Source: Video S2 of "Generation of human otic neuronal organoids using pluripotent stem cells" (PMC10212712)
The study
The authors use a stepwise 3D protocol to differentiate human embryonic stem cells towards spiral ganglion neurons, the neurons that carry signals from cochlear hair cells to the brain, and examine the cells and activity in the resulting organoids.

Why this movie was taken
It is part of the functional tests at about day 60 of differentiation. A whole living organoid was loaded with the calcium dye Fluo-4 AM (green, brighter when calcium rises) and imaged by confocal microscopy at room temperature, with no glutamate added. The organoid is probably from H9 cells, but this is not stated for this movie. Single panel; red outlines are the authors' regions of interest, one central with others around it. Images were taken every 5–10 s; the printed clock runs from 0 to about 28.5 min. Scale bar 20 µm.

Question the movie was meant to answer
Does calcium signal change over time without stimulation, and how do any changes in the outlined regions relate to each other?

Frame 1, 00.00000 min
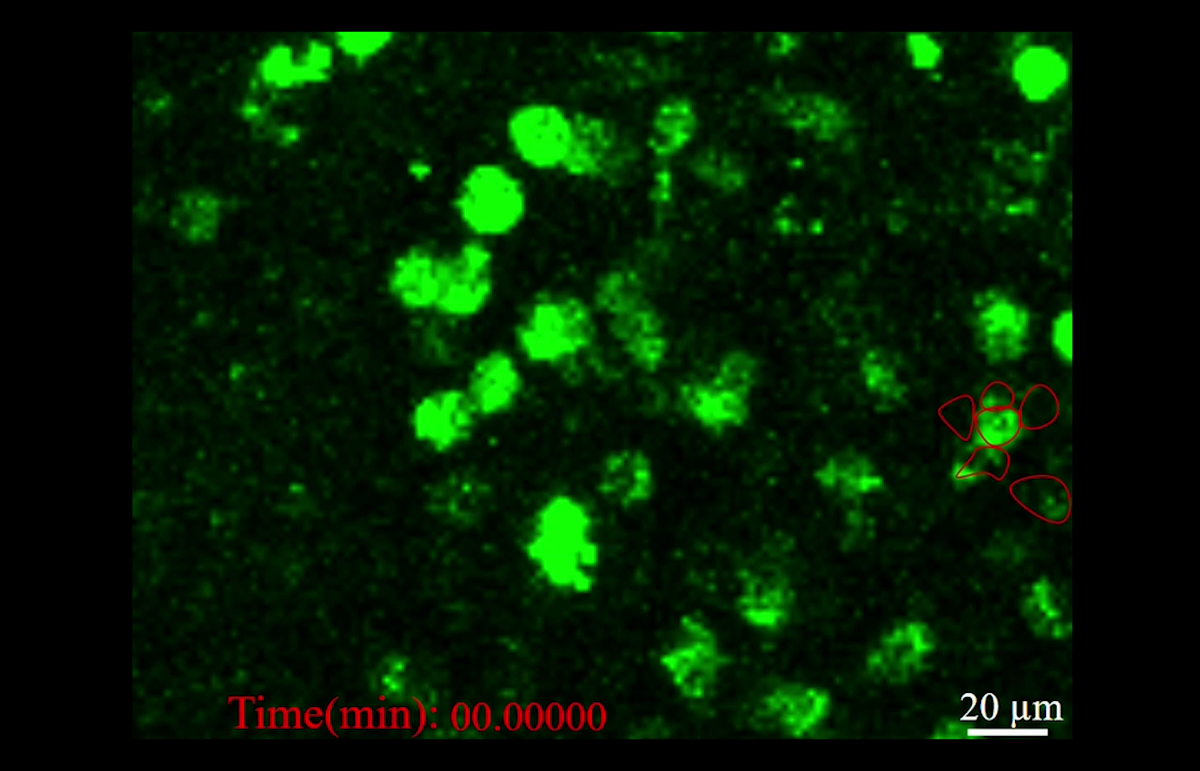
This organoid contains human stem-cell-derived cells steered toward spiral ganglion neurons, which in the cochlea receive glutamate from hair cells and fire toward the brainstem. Resting neurons hold cytosolic calcium near 100 nM using pumps and exchangers. Depolarization opens voltage-gated calcium channels, and receptors can also release calcium from the endoplasmic reticulum, so Fluo-4 brightens when either source opens. Developing spiral ganglion neurons in vivo are active before hearing begins, largely driven by hair cells. No glutamate is added here, so any rise would have to come from the organoid's own cells, through intrinsic excitability, local transmitter release or gap junctions. Sampling every 5–10 s can follow slow calcium waves but not single action potentials.

At the start, the cells differ widely in signal. Some rounded somata, roughly 10–15 µm across, are saturated, while others are faint and patchy. One frame cannot separate high calcium from heavier dye loading, depth, or stressed cells that have lost calcium control. The central outlined cell is already moderately bright around a darker interior spot, whereas its lateral neighbours are near background and the others show only patches of signal. The outlined cells therefore start from unequal baselines, and whether they are coupled is still untested.

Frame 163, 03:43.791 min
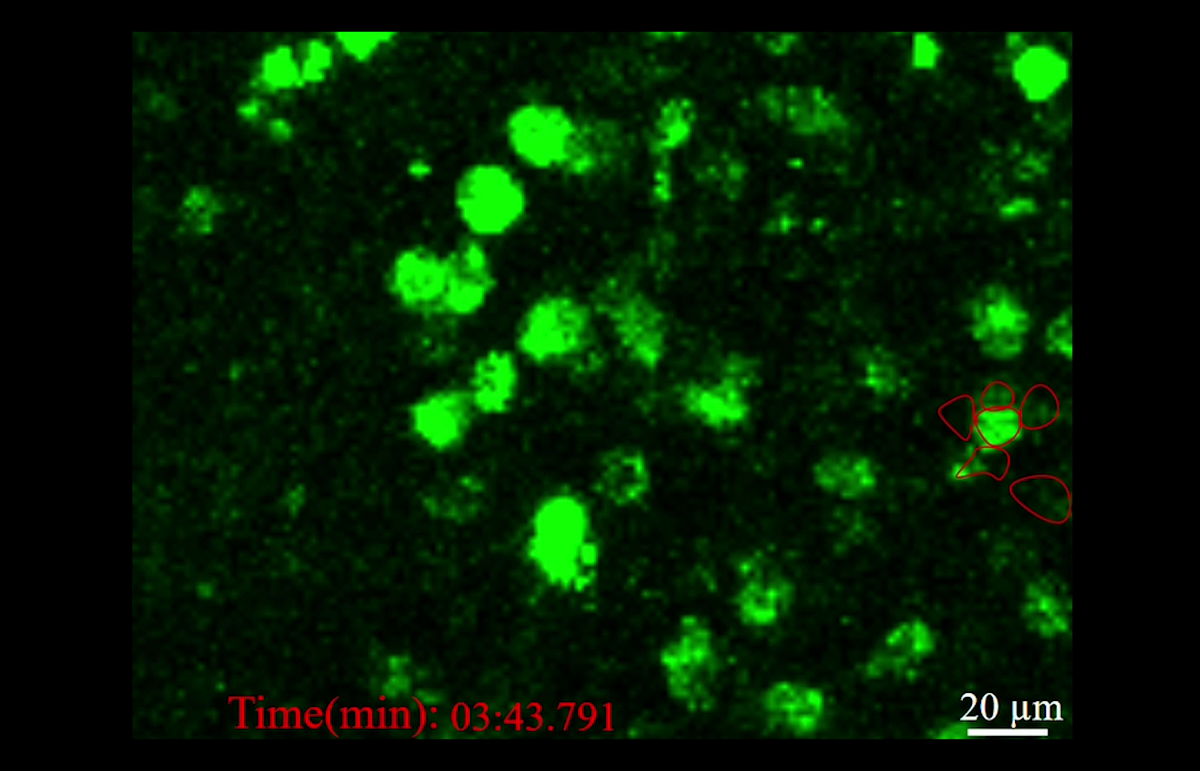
The central outlined cell raises its calcium spontaneously, with no glutamate added. Its soma changes little until 1:09, brightens from 1:17, is saturated by 1:34, stays near that level to about 2:45, and is patchier but still above its start by 3:44. Most other cells hold their level, so neither dye loading nor a field-wide focus shift readily explains the rise. A single action potential would clear within seconds. A plateau lasting minutes more likely reflects sustained depolarization with repeated firing, or store release followed by store-operated entry, with slow clearance by SERCA and plasma-membrane pumps, slower still at room temperature. Saturation hides the true peak.

The surrounding outlined cells show no comparable rise. An unoutlined soma at the field edge, about 25 µm away, does: after dimming over the first 50 s it brightens in the same sample as the central cell, 1:17, stays up for about two minutes and is down again by 3:35. One coincidence cannot separate a link from chance or slight movement at the edge. Two cells farther off fire briefly just before, an elongated soma around 0:43–1:00 and a lower-field soma about 75 µm away at 1:09, which clears within some 35 s. Spontaneous excitability is therefore not confined to the outlined group.

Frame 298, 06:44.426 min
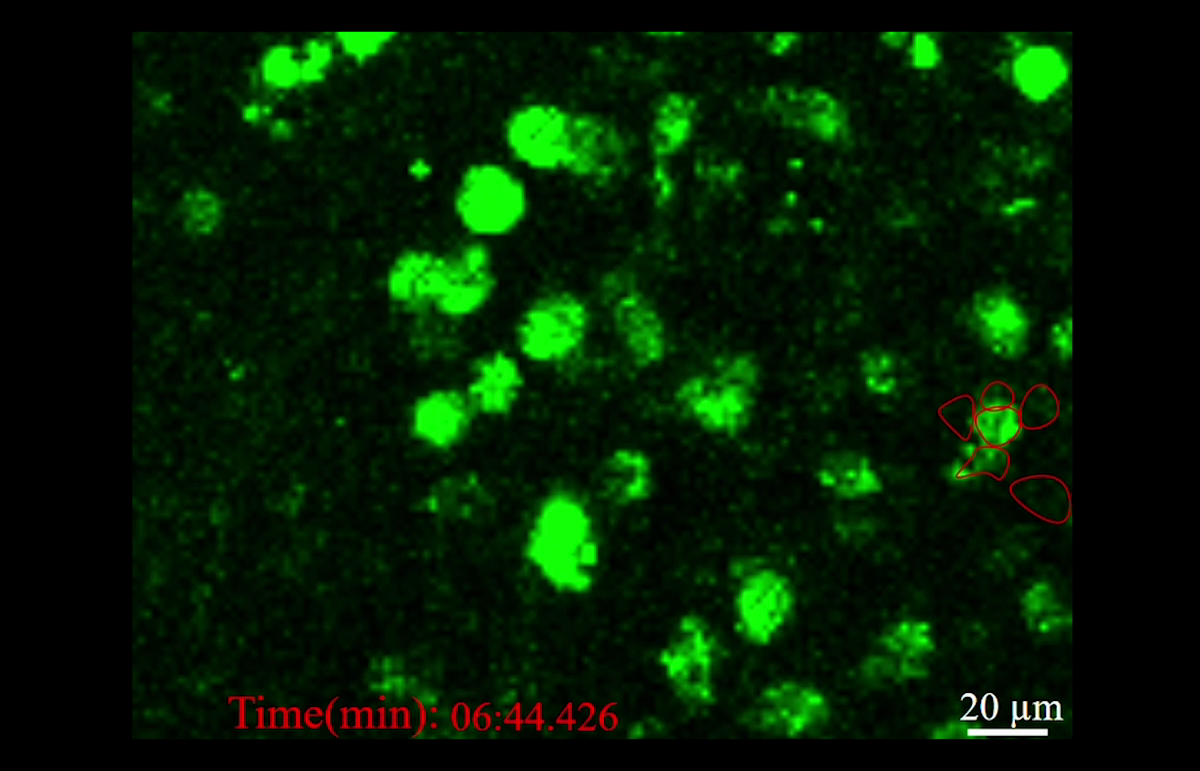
The central cell fires a second spontaneous calcium transient, and this time the outlined cell just below it, with the pointed end, joins in. The central soma has dimmed by 4:10 and both cells brighten at 4:35, when the central soma is already mostly full and the lower one about a third of the way up; both are near saturation by 4:44. The central cell may lead by a few seconds, though clipping shortens its apparent rise. The lower cell stayed dim during the first transient, so light spilling from its neighbour is a poor explanation. Intermittent gap-junction or paracrine signalling, or a shared input, could link them, and they could even be parts of one cell.

The central cell is back near its resting level by 5:44, whereas the lower cell has lost only about half its load by then and clears the rest over the next minute. Its pumps probably work against residual entry or store release. The upper neighbour carries a faint ring of signal from 6:01 for about half a minute, while the central cell is near rest; this could be a weak rise of its own. The other neighbours stay dim.

Beyond the group, a soma at the field margin about 100 µm away fires at 4:01–4:18, before the pair, and the lower-field soma brightens again by 6:44. Cells between hold steady, suggesting independent activity rather than a spreading wave.

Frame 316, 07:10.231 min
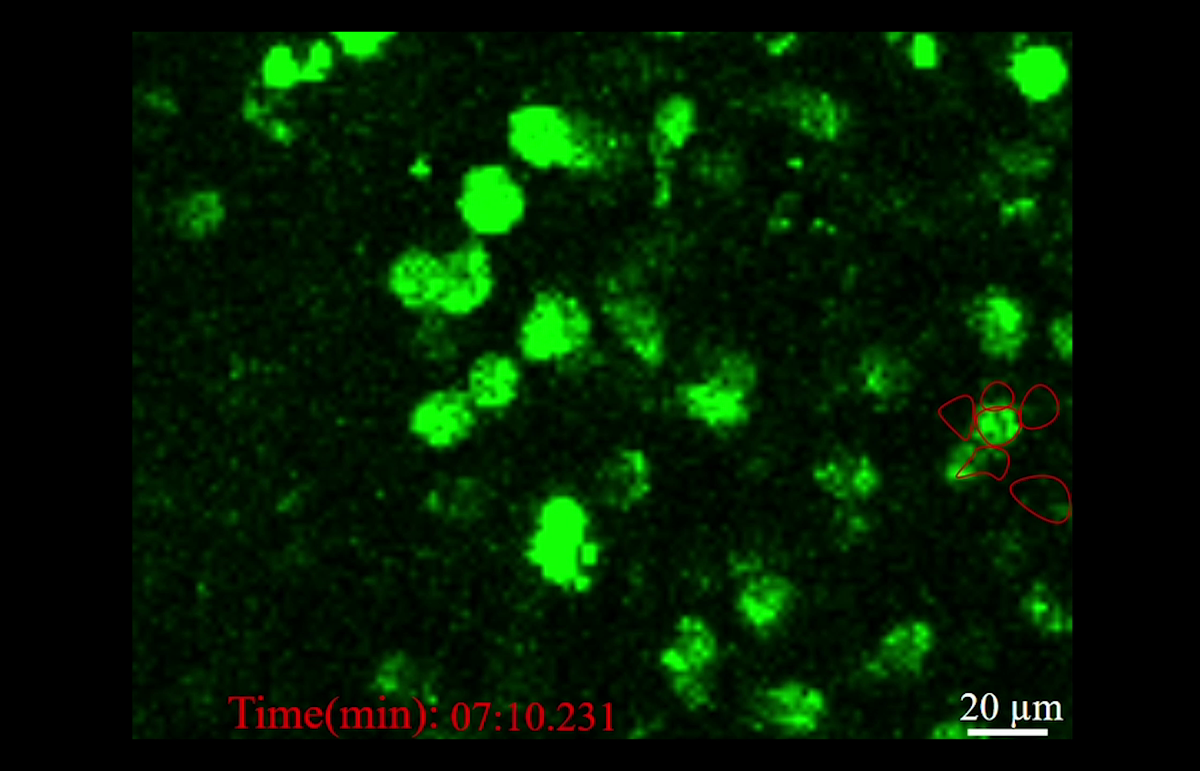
The unoutlined lower-field soma, about 75 µm from the group, brings its calcium back down, completing a second brief spontaneous transient like its first near 1:09. It is bright at 6:44, still fairly bright at 6:53, patchy by 7:01 and close to its resting level at 7:10. This full recovery within about 26 s is faster than the lower outlined cell's, which took some two minutes, so clearance speed or the size of the calcium load differs between cells. SERCA and plasma-membrane pumps and exchangers are the likely agents. A few other somata also lose some saturation, so slight focus drift could contribute, but the large saturated soma and others hold their level.

The central cell does not fire again; it stays at an intermediate, uneven level. The outlined cell below finishes clearing, leaving signal mainly around its pointed end, and the other neighbours remain dim. The distant transient therefore ends without a visible response in the outlined group, which fits local, unsynchronized activity.

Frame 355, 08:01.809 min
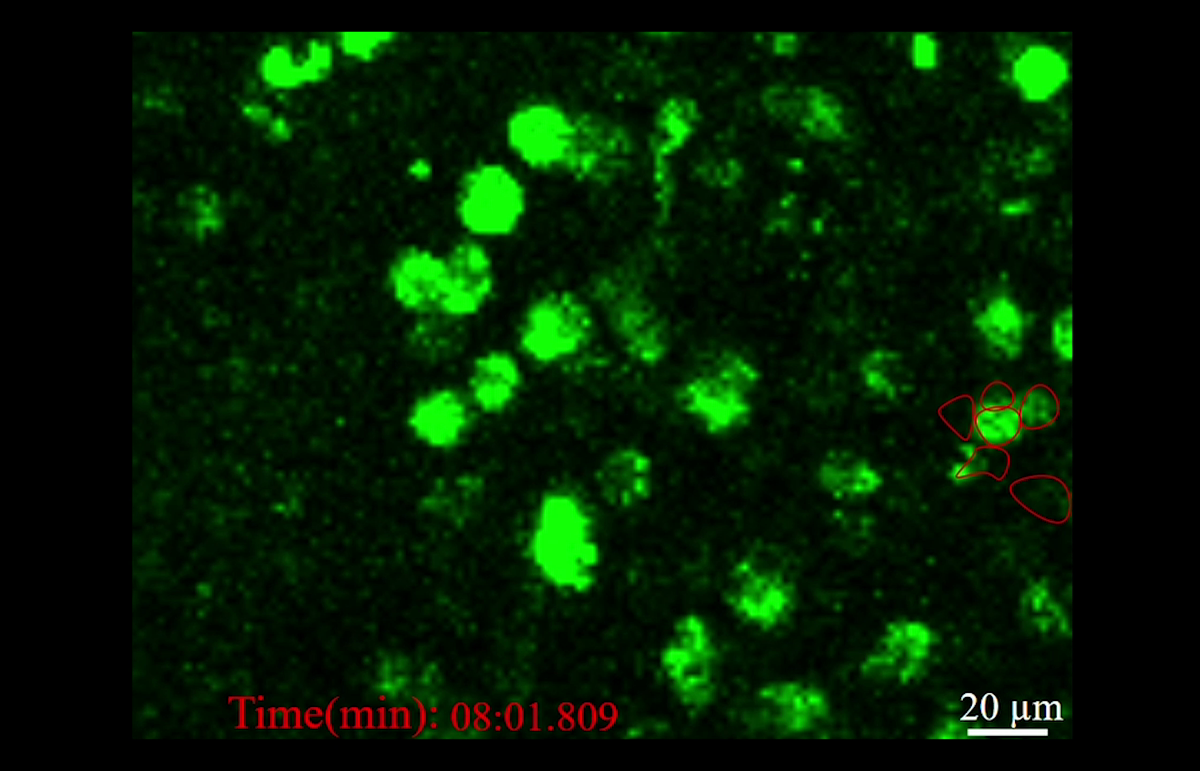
The central cell fires a third spontaneous calcium transient, now paired with a different partner: the outlined neighbour on its upper right. The neighbour lifts slightly above its quiet level from 7:18 and more by 7:35, while the central cell shows nothing beyond its usual variation. By 7:44 both jump together, the central soma to saturation and the neighbour to a bright level. The small early rise suggests that calcium was already climbing in the neighbour before the shared jump, although a foot of the same relative size would be lost in the central cell's higher, noisier baseline. The neighbour stayed dim when the central cell saturated before, so light spill is unlikely.

The lower cell, which joined the second transient, does not brighten this time, and the other outlined neighbours stay dim. Coupling is therefore selective but not fixed, which argues against a tightly joined gap-junction network. Transmitter or ATP release that only sometimes brings a cell to threshold, variable refractoriness, or chance overlap could all explain it.

The neighbour loses part of its signal by 7:53 but remains well above its quiet level at 8:01, so some entry or store release probably persists. The central cell also comes down unevenly from saturation. The lower-field soma starts to brighten again at 8:01.

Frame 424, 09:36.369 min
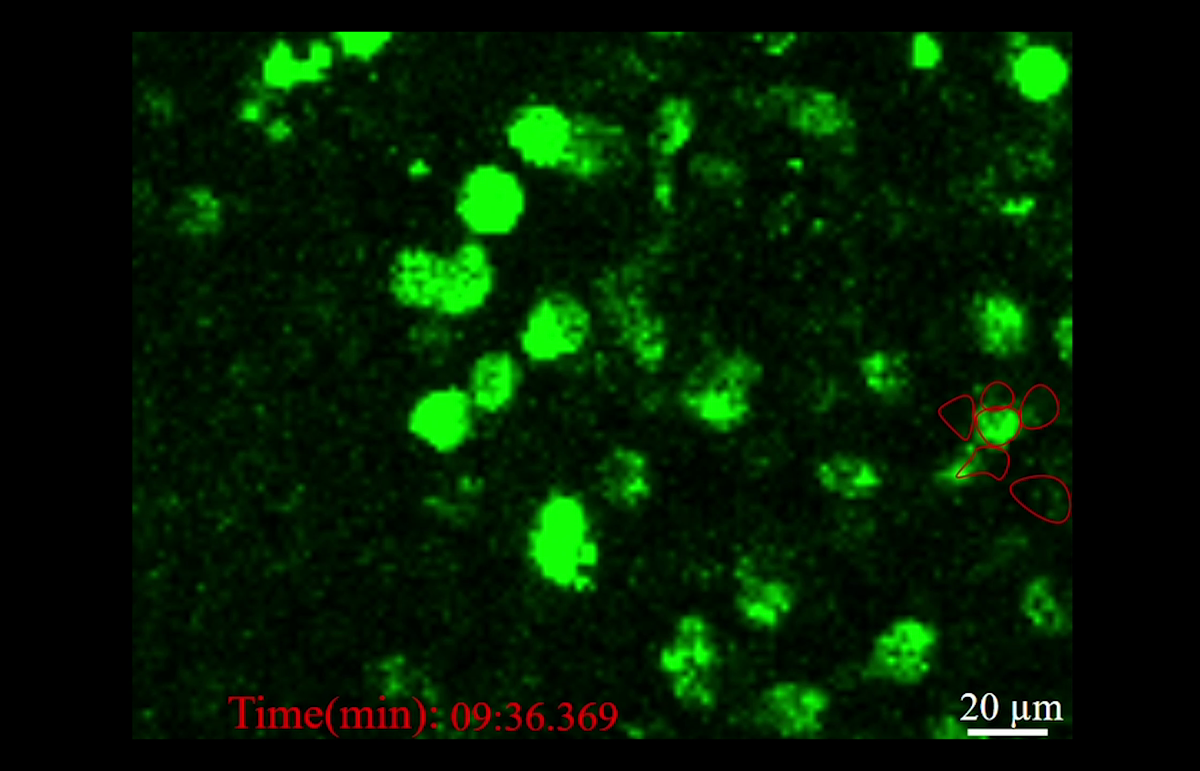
The outlined group comes down from its third event and starts no new one. The central cell and its upper-right partner both hold a partly raised level until about 8:45–8:55 and then fall, the partner close to background by 9:28 and the central cell to its usual uneven, intermediate level by 9:19. Their shared shoulder probably means that entry or store release continued in both for about a minute. The partner's rise was a reversible calcium load, not lasting overload. The central cell's high resting level could reflect heavier dye loading or genuinely higher calcium.

The central cell's three rises began a little over three minutes apart, so less than two quiet minutes is not yet a missed event. That spacing could reflect slow store refilling or recovery of excitability, but three events cannot establish a rhythm.

Elsewhere, the lower-field soma peaks at 8:10 and is back to rest by 8:44, its third short transient. A saturated soma about 140 µm away, across the field, fills its outline from about 9:10 as its upper edge also saturates. These changes follow no common timing, which fits cells acting independently.

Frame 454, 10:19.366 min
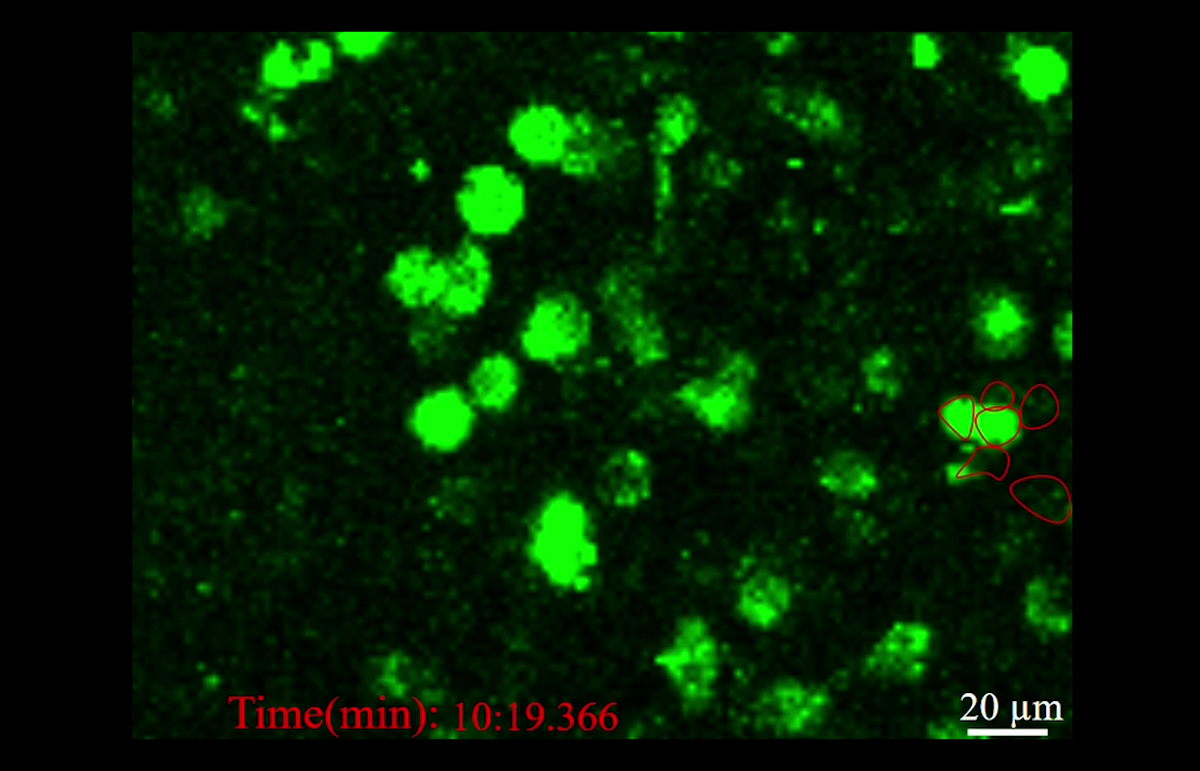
The central cell fires a fourth spontaneous calcium transient, with a third partner, the outlined neighbour on its left, and here the partner starts first. The left cell brightens at 9:53 beside the central cell, spreads across its soma at 10:02 and 10:10, reaching over a third of its final rise, then jumps to saturation at 10:19. The central cell is still at its resting level at 9:53 and 10:02, shows at most a small rise at 10:10, and saturates only at 10:19. A ramp of roughly 25 s followed by a jump suggests gradual entry or store release in the left cell that reaches threshold. Light spill cannot explain it, since the central cell was not yet bright.

The earlier partners, below and on the upper right, do not join. The central cell is the common member of three paired events with changing partners, but this order argues against it simply driving them. It may instead be an excitable hub that any one neighbour can trigger through ATP or another paracrine signal, or both cells may follow an unseen input.

This rise follows the third by about two and a half minutes, strengthening the case for a loose rhythm. Far across the field, the saturated soma that filled after 9:10 stays enlarged, but no wave links it to the group.

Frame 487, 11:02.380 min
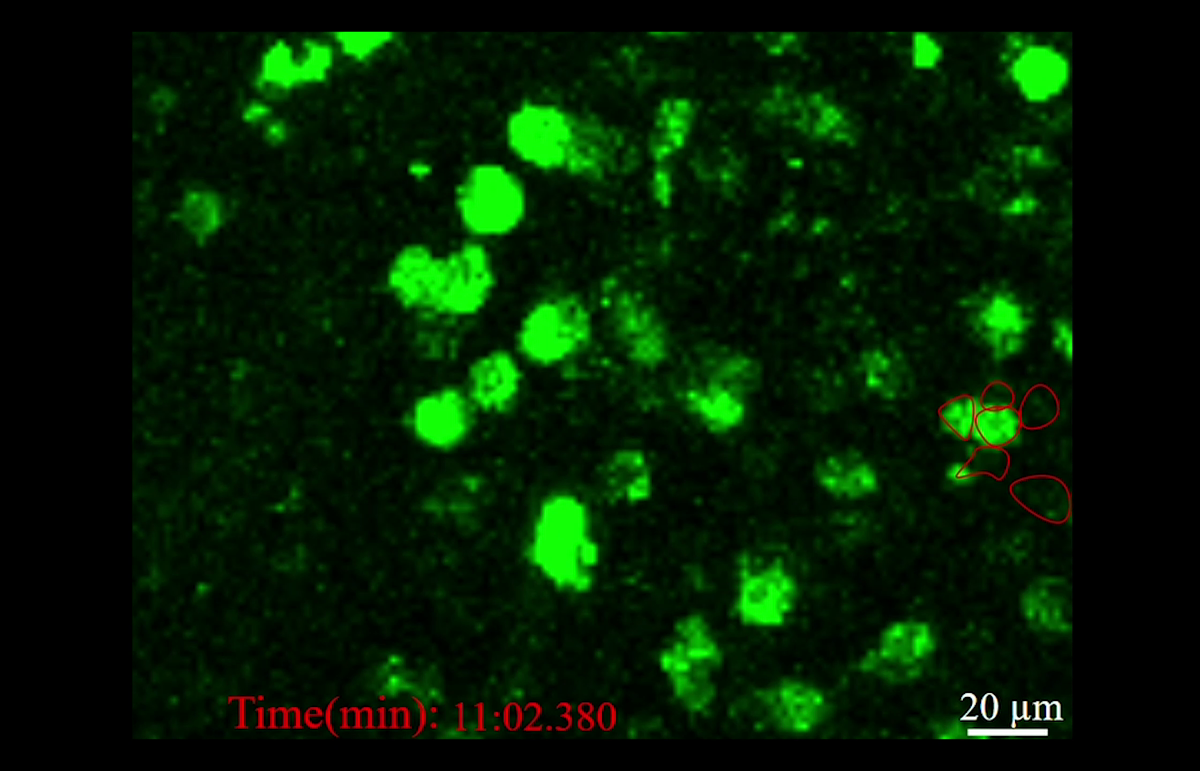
The central cell and its left-hand partner are both coming down from their joint transient, but slowly. Both somata lose their solid saturation within the first 10–20 s and then linger: at 11:02 the central cell is bright but patchy, and the left cell still holds most of the load it gained. The upper-right partner faded sooner after its own rise, so the left cell probably took a larger calcium load or still has some entry or store release opposing its pumps. A shared decline fits parallel clearance in two cells and does not by itself require a link between them.

The upper, upper-right and lower outlined neighbours stay dim, so no delayed spread appears within about 40 s. Far from the group, the lower-field soma that fired near 1:09, 6:44 and 8:10 fills again between 10:53 and 11:02, while most cells around it hold steady. Its repeated brief rises mark it as a spontaneously active cell in its own right, not tied to the group's events.

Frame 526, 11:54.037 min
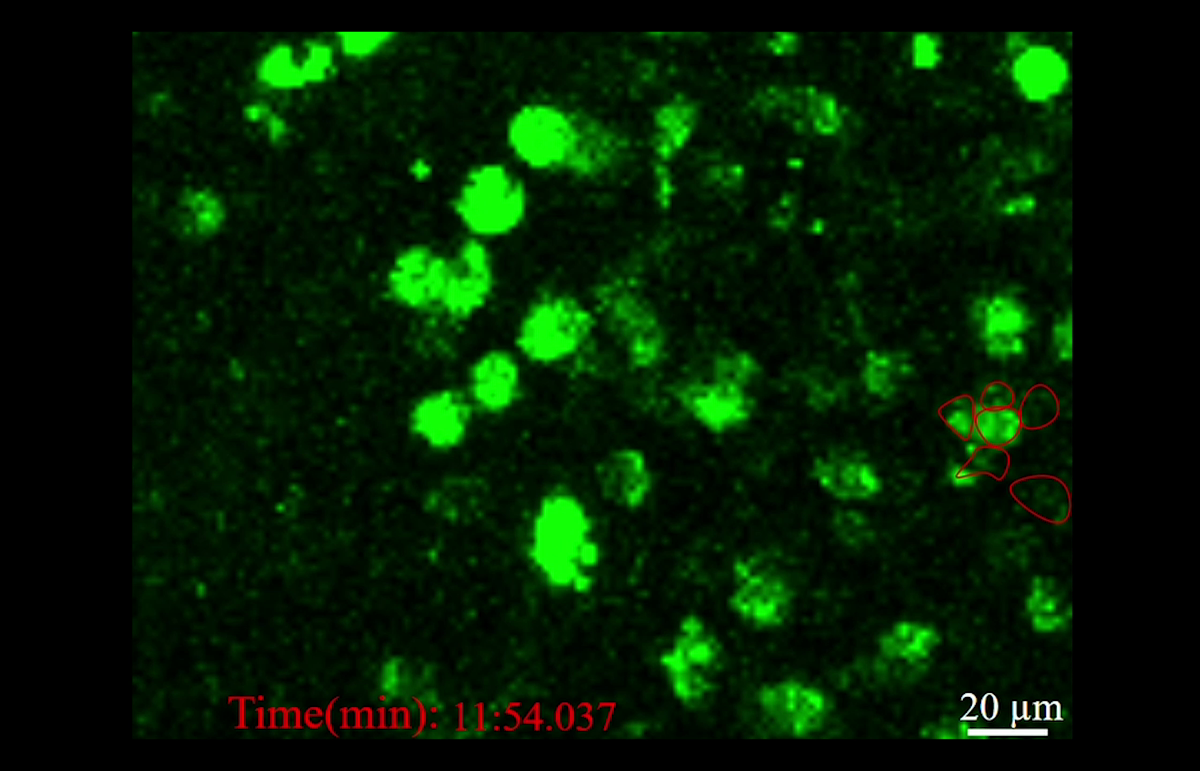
The lower-field soma clears another spontaneous calcium load. Most of its rise is gone by 11:28 and it is at its resting, patchy level by 11:54. This is the same cell that recovered within about 26 s after 6:44, and its return is similar, so its pumps and exchangers handle successive loads in much the same way. Cells around it largely hold their level, so a shared focus shift is unlikely.

In the outlined group, the left cell falls to about 40% of its rise by 11:28 and then hovers there to 11:54, well above its quiet level. A fast fall followed by a shelf suggests that residual entry, store release or mitochondrial return now balances extrusion, so its recovery is not yet complete. The central cell settles to its usual uneven, intermediate level and does not fire again, about 95 s after its fourth rise, still within its earlier spacing. The two cells therefore clear at different speeds after a shared event. The upper neighbour's faint signal at 11:54 is too close to noise to count as recruitment.

